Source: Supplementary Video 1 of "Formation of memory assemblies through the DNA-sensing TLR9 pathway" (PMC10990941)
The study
The authors train mice in contextual fear conditioning and examine DNA damage, DNA sensing and inflammatory signalling in hippocampal neurons, alongside work in cultured neurons.

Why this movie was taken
It is a live-imaging companion to biochemical work on DNA outside the nucleus. It shows primary hippocampal neurons from newborn C57BL/6N mice, cultured for 14 days. The methods describe 25 µM NMDA for 10 min, washing, then 1 h in dyes before imaging; the caption does not mention NMDA for this clip. PicoGreen (green) labels double-stranded DNA, MitoTracker (red) labels mitochondria, and CellMask (blue) labels the cell membrane of neurons. Overlap of green and red appears yellow. Single merged panel, spinning-disc confocal, 100× magnification, 1 frame per 10 s; the printed clock runs from 0 to about 6 min 9 s. Some file frames are repeats. Scale bar 2 µm.

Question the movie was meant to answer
Where are the DNA-dye signals relative to the mitochondria and the neuronal membrane, and how do the signals behave over time?

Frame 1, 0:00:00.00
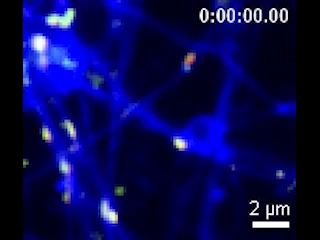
These are the processes of cultured hippocampal neurons, a mesh of thin neurites outlined by CellMask. The neurites meet a thick, membrane-rich trunk or soma edge and a swollen junction with a dim centre. No nucleus is recognisable here, so the PicoGreen spots report mainly DNA outside the nucleus.

Neuronal mitochondria normally carry their own genomes, packed into nucleoids, and travel along microtubules or park where ATP and calcium buffering are needed. Most of the DNA signal fits that: PicoGreen and MitoTracker coincide in short bodies about 0.5–1.4 µm long, strung along the neurites and beside the swollen junction.

The match is not complete. On one fine neurite, a MitoTracker-dominated body has a more DNA-dye-rich end; that end also carries CellMask, which a nucleoid should not, so it may be a separate neighbour. A small PicoGreen-dominated spot lies away from the brightest neurites, a similar patch lies beside the thick trunk, and a body within the trunk combines PicoGreen with CellMask. These could be DNA outside mitochondria, mitochondria too depolarised to hold MitoTracker, or debris; light microscopy cannot place DNA inside or outside an organelle at this scale.

The movie asks whether these DNA signals stay with mitochondria, move, or separate from them. In other cells, strong calcium load can depolarise mitochondria and release mtDNA to cytosolic sensors, but NMDA exposure is unconfirmed for this clip. At the start, then, most DNA-dye signal is mitochondria-associated, with a few exceptions to follow.

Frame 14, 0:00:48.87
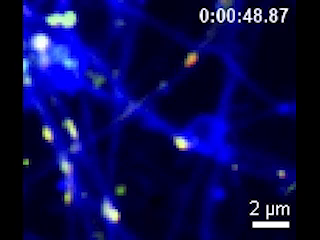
A small PicoGreen-positive body leaves its mitochondrial neighbour on the fine neurite, returns, and leaves again. What I called the mitochondrion's DNA-rich end is therefore probably a distinct neighbour. The spot stands about 1 µm away at 18 s, the signal is back beside the mitochondrion by about 29–40 s, and a similar spot lies roughly 2 µm along the neurite at 48 s. If it is one body, it covered about 1.5 µm in the last ten seconds, within the range of microtubule motors. Its mixed signal, including CellMask, also fits an endosome or lysosome carrying dye, so mtDNA release is not shown.

The mitochondrion stays put with its MitoTracker, and with the visitor away it still shows PicoGreen of its own, so it has neither visibly collapsed nor given up its DNA signal.

A slender mitochondrion where this neurite crosses the larger process brightens about twofold and lengthens, and another faint thread appears beyond the visited mitochondrion. They may be slender mitochondria extending, but MitoTracker and PicoGreen also rise by roughly a fifth to a quarter across the field, so dye uptake or focus could contribute.

Most other mitochondria remain parked with their DNA signal. The isolated PicoGreen spot is also still, which suggests it is anchored rather than freely diffusing.

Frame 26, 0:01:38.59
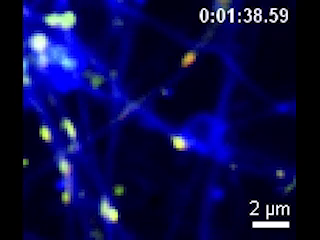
The small mixed-signal body keeps shuttling beside the fine neurite, with little net displacement from its mitochondrial neighbour. It lies nearly 3 µm from that mitochondrion at 60 s, returns to about 1.5 µm by 88 s, and is just over 2 µm away now. The movie does not establish that it budded from the mitochondrion.

Bidirectional motors can move endosomes and lysosomes back and forth, but the body also strays about half a micrometre off the neurite's axis. A tethered vesicle, a mobile filopodium or loosely attached debris jostled by Brownian motion is therefore at least as plausible. Its CellMask and PicoGreen signals part and change order, as expected if a moving body is caught in successive channel exposures, so this need not mean DNA leaving a membrane.

The neighbouring mitochondrion keeps both dyes while the visitor is 1.5–3 µm away, so much of its PicoGreen is its own, as expected if it carries mtDNA. The slender signal nearby stops lengthening, and the isolated PicoGreen spot stays put. Most DNA signal remains mitochondria-associated, with no visible release.

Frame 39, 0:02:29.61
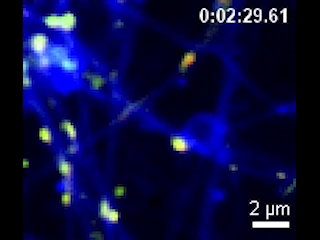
The small mixed-signal body moves back toward its mitochondrial neighbour, still shuttling rather than departing. It sits about 2 µm from the mitochondrion at 1:48, closes to roughly 1.2 µm by 2:08, slips back to about 1.5 µm at 2:19, and now its PicoGreen signal abuts the mitochondrion's near end while its CellMask signal lies about 0.7 µm away. A body moving between successive channel exposures would split this way, so the gap need not mean DNA is leaving a membrane.

This re-creates the "DNA-rich end" seen at the start, which was therefore more likely this same visitor than the mitochondrion's own nucleoid. Repeated returns to one short stretch favour a tethered vesicle or mobile protrusion over long-range motor transport. Contact or fusion with the mitochondrion is below the resolution here.

The mitochondrion keeps its MitoTracker, the other mitochondria stay parked with their DNA signal, and the isolated PicoGreen spot remains anchored. No DNA release is visible.

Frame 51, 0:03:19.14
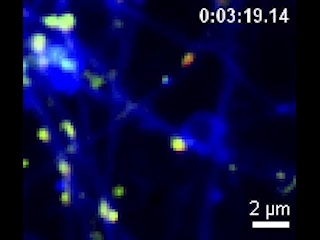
The small mixed-signal body touches the mitochondrion's flank, moves away and pauses, while the mitochondria on this fine neurite begin to lose both dyes. The body lies within about 0.6 µm of the mitochondrion's centre at 2:38, stands about 1.6 µm away along the neurite by 2:49, and stays there through 3:19. A fast move followed by a 30-second pause fits a vesicle that detaches from a motor and docks, or a tethered body that catches on the neurite.

While it rests, its PicoGreen and CellMask signals largely coincide, which supports motion between channel exposures as the cause of the earlier splits. The PicoGreen-rich end has gone with the visitor, further evidence that it belonged to that body.

The mitochondrion remains visible, but since 2:19, when the visitor also stood clear of it, its MitoTracker has fallen by about a third and its own PicoGreen by about two fifths. The slender mitochondria on the same neurite fade too, one almost completely, whereas CellMask there drops no faster than in other neurites. That makes a general focus shift less likely; local depolarisation, light damage or a small displacement of the mitochondria out of the plane could each explain it. The visitor looks brighter while it rests, but a still particle is also sharper, so DNA transfer is not shown.

Most other mitochondria keep their DNA signal, and the isolated PicoGreen spot remains anchored.

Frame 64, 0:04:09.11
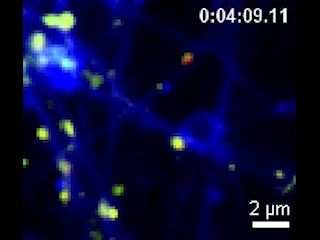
The small mixed-signal body moves away again along the fine neurite, then turns back, while its mitochondrial neighbour goes on losing both dyes. From about 1.6 µm from that mitochondrion the body drifts to roughly 2 µm by 3:38, reaches nearly 3 µm by 3:48, and returns to about 2 µm now.

Its PicoGreen and CellMask signals separate by about 0.4–0.5 µm and keep the same order from 3:48 to 4:09, even though net travel has reversed. Steady motion between exposures should have flipped that order, so my earlier explanation now looks incomplete. Two loosely linked bodies, perhaps a DNA-dye-bearing particle and a membrane vesicle or protrusion, become more plausible, although fast jitter within each ten-second interval could still produce it. Neither reading shows DNA leaving a mitochondrion.

The mitochondrion stays parked, but it now holds only about half the MitoTracker and two fifths of the PicoGreen it had at 2:19. Its PicoGreen has fallen more than its MitoTracker, so DNA-dye signal there is declining even with the visitor away; weaker dye retention, lost mtDNA or a focus change cannot be told apart. The slender signal where the fine neurite meets the larger process has largely gone. The bright mitochondrion beside the swollen junction also loses about a quarter of its MitoTracker from 2:29, so fading is not confined to dim structures, although the largest trunk cluster and the isolated PicoGreen spot persist.

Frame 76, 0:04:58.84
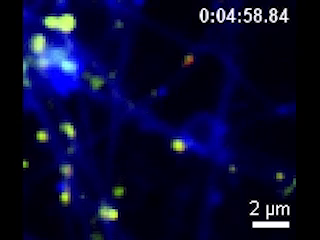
The small mixed-signal body makes another full round trip past its mitochondrial neighbour. It approaches from about 2 µm to 1.4 µm by 4:20 and reaches the mitochondrion at 4:31, with PicoGreen on one flank and CellMask on another. By 4:50 it is about 3 µm away along the fine neurite, and it has now turned back to about 2.5 µm. These repeated reversals without settling fit a tethered or loosely held particle, though motor-driven shuttling of an endosome or lysosome remains possible.

The spacing between its PicoGreen and CellMask signals varies from roughly 0.3 to 0.8 µm, and their orientation swings around. That argues against a rigid pair, so my earlier two-body reading weakens: a flexible link or fast motion between channel exposures would explain it better.

The mitochondrion's already reduced MitoTracker and PicoGreen are nearly the same just before and after contact, and the added PicoGreen leaves with the visitor, so this contact brings no visible DNA release or transfer. It holds about two fifths of its 2:19 MitoTracker.

Elsewhere, a stretched mitochondrial signal beside the trunk loses brightness in its upper half and middle, leaving two more distinct spots. Both were already present as brighter ends, so this could be fission, retraction or uneven dye loss. Most other parked bodies keep some DNA signal, and the isolated PicoGreen spot stays anchored.

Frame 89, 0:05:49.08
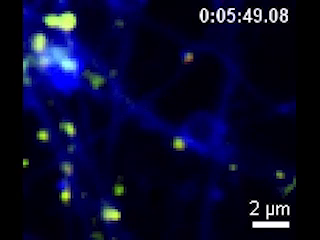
The small mixed-signal body hovers along the fine neurite, then apparently returns to its mitochondrial neighbour, so it is still confined to the same stretch. From 4:58 to 5:38 it jitters about 2.2–3 µm from the mitochondrion. At 5:49 nothing is left there, while the mitochondrion has gained PicoGreen and a CellMask fringe on one side. If this is the visitor, it crossed over 2 µm in ten seconds, at least 0.2 µm/s. Motor transport could manage that, but so could Brownian motion of a tethered particle; a body slipping out of focus is less likely, since both dyes reappear at the mitochondrion.

The visitor's PicoGreen dims at 5:38, but the next frame's signal argues against lasting DNA loss; fast motion or a focus shift probably explains it.

The mitochondrion continues its slow decline: at 5:38, before the visitor arrives, it holds about 30% of its 2:19 MitoTracker and 20% of its PicoGreen. The PicoGreen that appears ten seconds later therefore probably reflects overlap with the visitor, not DNA emerging. The mitochondrion beside the swollen junction has also lost more than half its MitoTracker since 2:29, while the largest trunk cluster keeps nearly all of its own, so the loss is uneven across mitochondria. The isolated PicoGreen spot stays anchored.

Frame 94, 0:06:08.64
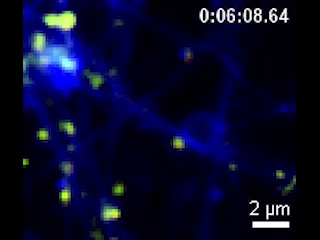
The small mixed-signal body leaves its mitochondrial neighbour again and returns, still confined after six minutes. At 5:58 its PicoGreen lies about 0.7 µm from the mitochondrion and its CellMask about 1.1 µm away; by 6:08 both abut the mitochondrion, on different flanks. The PicoGreen added at 5:49 left with the visitor, supporting overlap rather than emerging DNA. Their changing arrangement again fits a tethered, jittering particle imaged in successive exposures, or loosely linked bodies.

With the visitor beside rather than on it at 5:58, the mitochondrion shows only dim MitoTracker, about a third of its earlier core brightness, and almost no PicoGreen. It had its own PicoGreen in the first minutes while the visitor was 2–3 µm away, so the near-absence now is a gradual loss and not evidence that it never carried mtDNA. Falling membrane potential with weaker dye retention, light damage, mtDNA loss or a small displacement out of the plane could produce it. CellMask on this neurite fades no more than in other neurites, so bleaching or a shift of the whole plane is unlikely to be the full cause.

Most other PicoGreen bodies remain parked with MitoTracker, and the isolated PicoGreen spot stays anchored. The movie therefore shows mostly mitochondria-associated DNA signal, one mobile exception of unresolved origin, and a mitochondrion that gradually loses both dyes; no discrete release of mtDNA is visible.

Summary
In cultured hippocampal neurites, mitochondria carry their own genomes and mostly sit parked. At 0:00 most PicoGreen coincides with MitoTracker in short bodies along CellMask-outlined processes, and most of these bodies stay within about half a micrometre of their positions for six minutes. Parking is usual: in other hippocampal cultures about 77% of axonal mitochondria were stationary or only oscillating (PMC2467486). One isolated PicoGreen-dominated spot also stays put. The exception is a small body carrying PicoGreen and CellMask, which moves back and forth beside a mitochondrion on a fine neurite. It is just over 2 µm away at 1:38, 1.7 µm at 3:19 and 2.5 µm at 4:58, and it touches the mitochondrion again at 6:08. It probably is a tethered or loosely held particle, though motor-driven shuttling of an endosome or lysosome remains possible. On the same neurite, one slender mitochondrial signal is present at 0:00 and lengthens in the first minute, and another appears by 0:40; both fade from about 2:40 and have largely gone by 4:09. CellMask falls steadily to about half. MitoTracker and PicoGreen both rise for about two minutes, then decline unevenly: several neurite mitochondria lose half or more of both dyes, while the largest trunk cluster keeps nearly all of its own. Bleaching contributes but does not explain this unevenness.

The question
The movie answers the question partly. Most PicoGreen lies with MitoTracker within or beside CellMask-marked processes, from 0:00 through 6:08, as expected for mtDNA. Not all of it does: the isolated spot and a patch beside the trunk have little MitoTracker, a body in the thick trunk combines PicoGreen with CellMask, and the mobile body repeatedly leaves and rejoins its neighbour. DNA-dye signal therefore occurs apart from recognisable mitochondria, but no frame shows it emerging from one. The DNA signal does change over time: some mitochondria lose PicoGreen along with MitoTracker, which is loss of dye signal and not proof of lost or released DNA. A single merged plane cannot place DNA inside or outside a membrane at this scale, and without confirmed treatment or a control, nothing can be attributed to NMDA.

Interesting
First, the mitochondrion the mobile body visits has its own PicoGreen at 1:00–2:19, with the body mostly 1.5–3 µm away, but by 5:38 it holds about 20% of that PicoGreen and 30% of its MitoTracker. The slender mitochondria on that neurite fade too, while its CellMask fades no more than elsewhere. A local fall in membrane potential is my guess; confidence is high for the loss of signal, low for the cause. TMRM, TFAM labelling and z-stacks would separate depolarisation, DNA loss and movement out of the plane.

Second, the PicoGreen and CellMask body in the thick trunk has little MitoTracker and roughly doubles its PicoGreen by 3:19, then holds that level; the patch beside the trunk does the same. Either could be an endolysosome holding DNA, a compartment where TLR9 senses DNA in other cells. My confidence is low, because dye accumulation or overlap could look the same. LAMP1 labelling, a DNA antibody and DNase controls would test it.

Third, mitochondria along the neurites near the trunk shorten, two of them from about 1.1 and 1.4 µm to 0.7 and 0.9 µm, and a stretched signal loses its middle, leaving its two ends distinct by 4:58. In another study of cultured hippocampal neurons, dendritic mitochondria rounded within 3–5 minutes of NMDA (PMC10943477). If this clip followed the stated protocol, imaging began more than an hour after NMDA, so that rapid response is a poor match. Confidence is moderate for the shorter signal, low for fission or rounding, because uneven dye loss would look similar. Matrix-targeted GFP, Drp1 inhibition and reduced illumination would separate these.

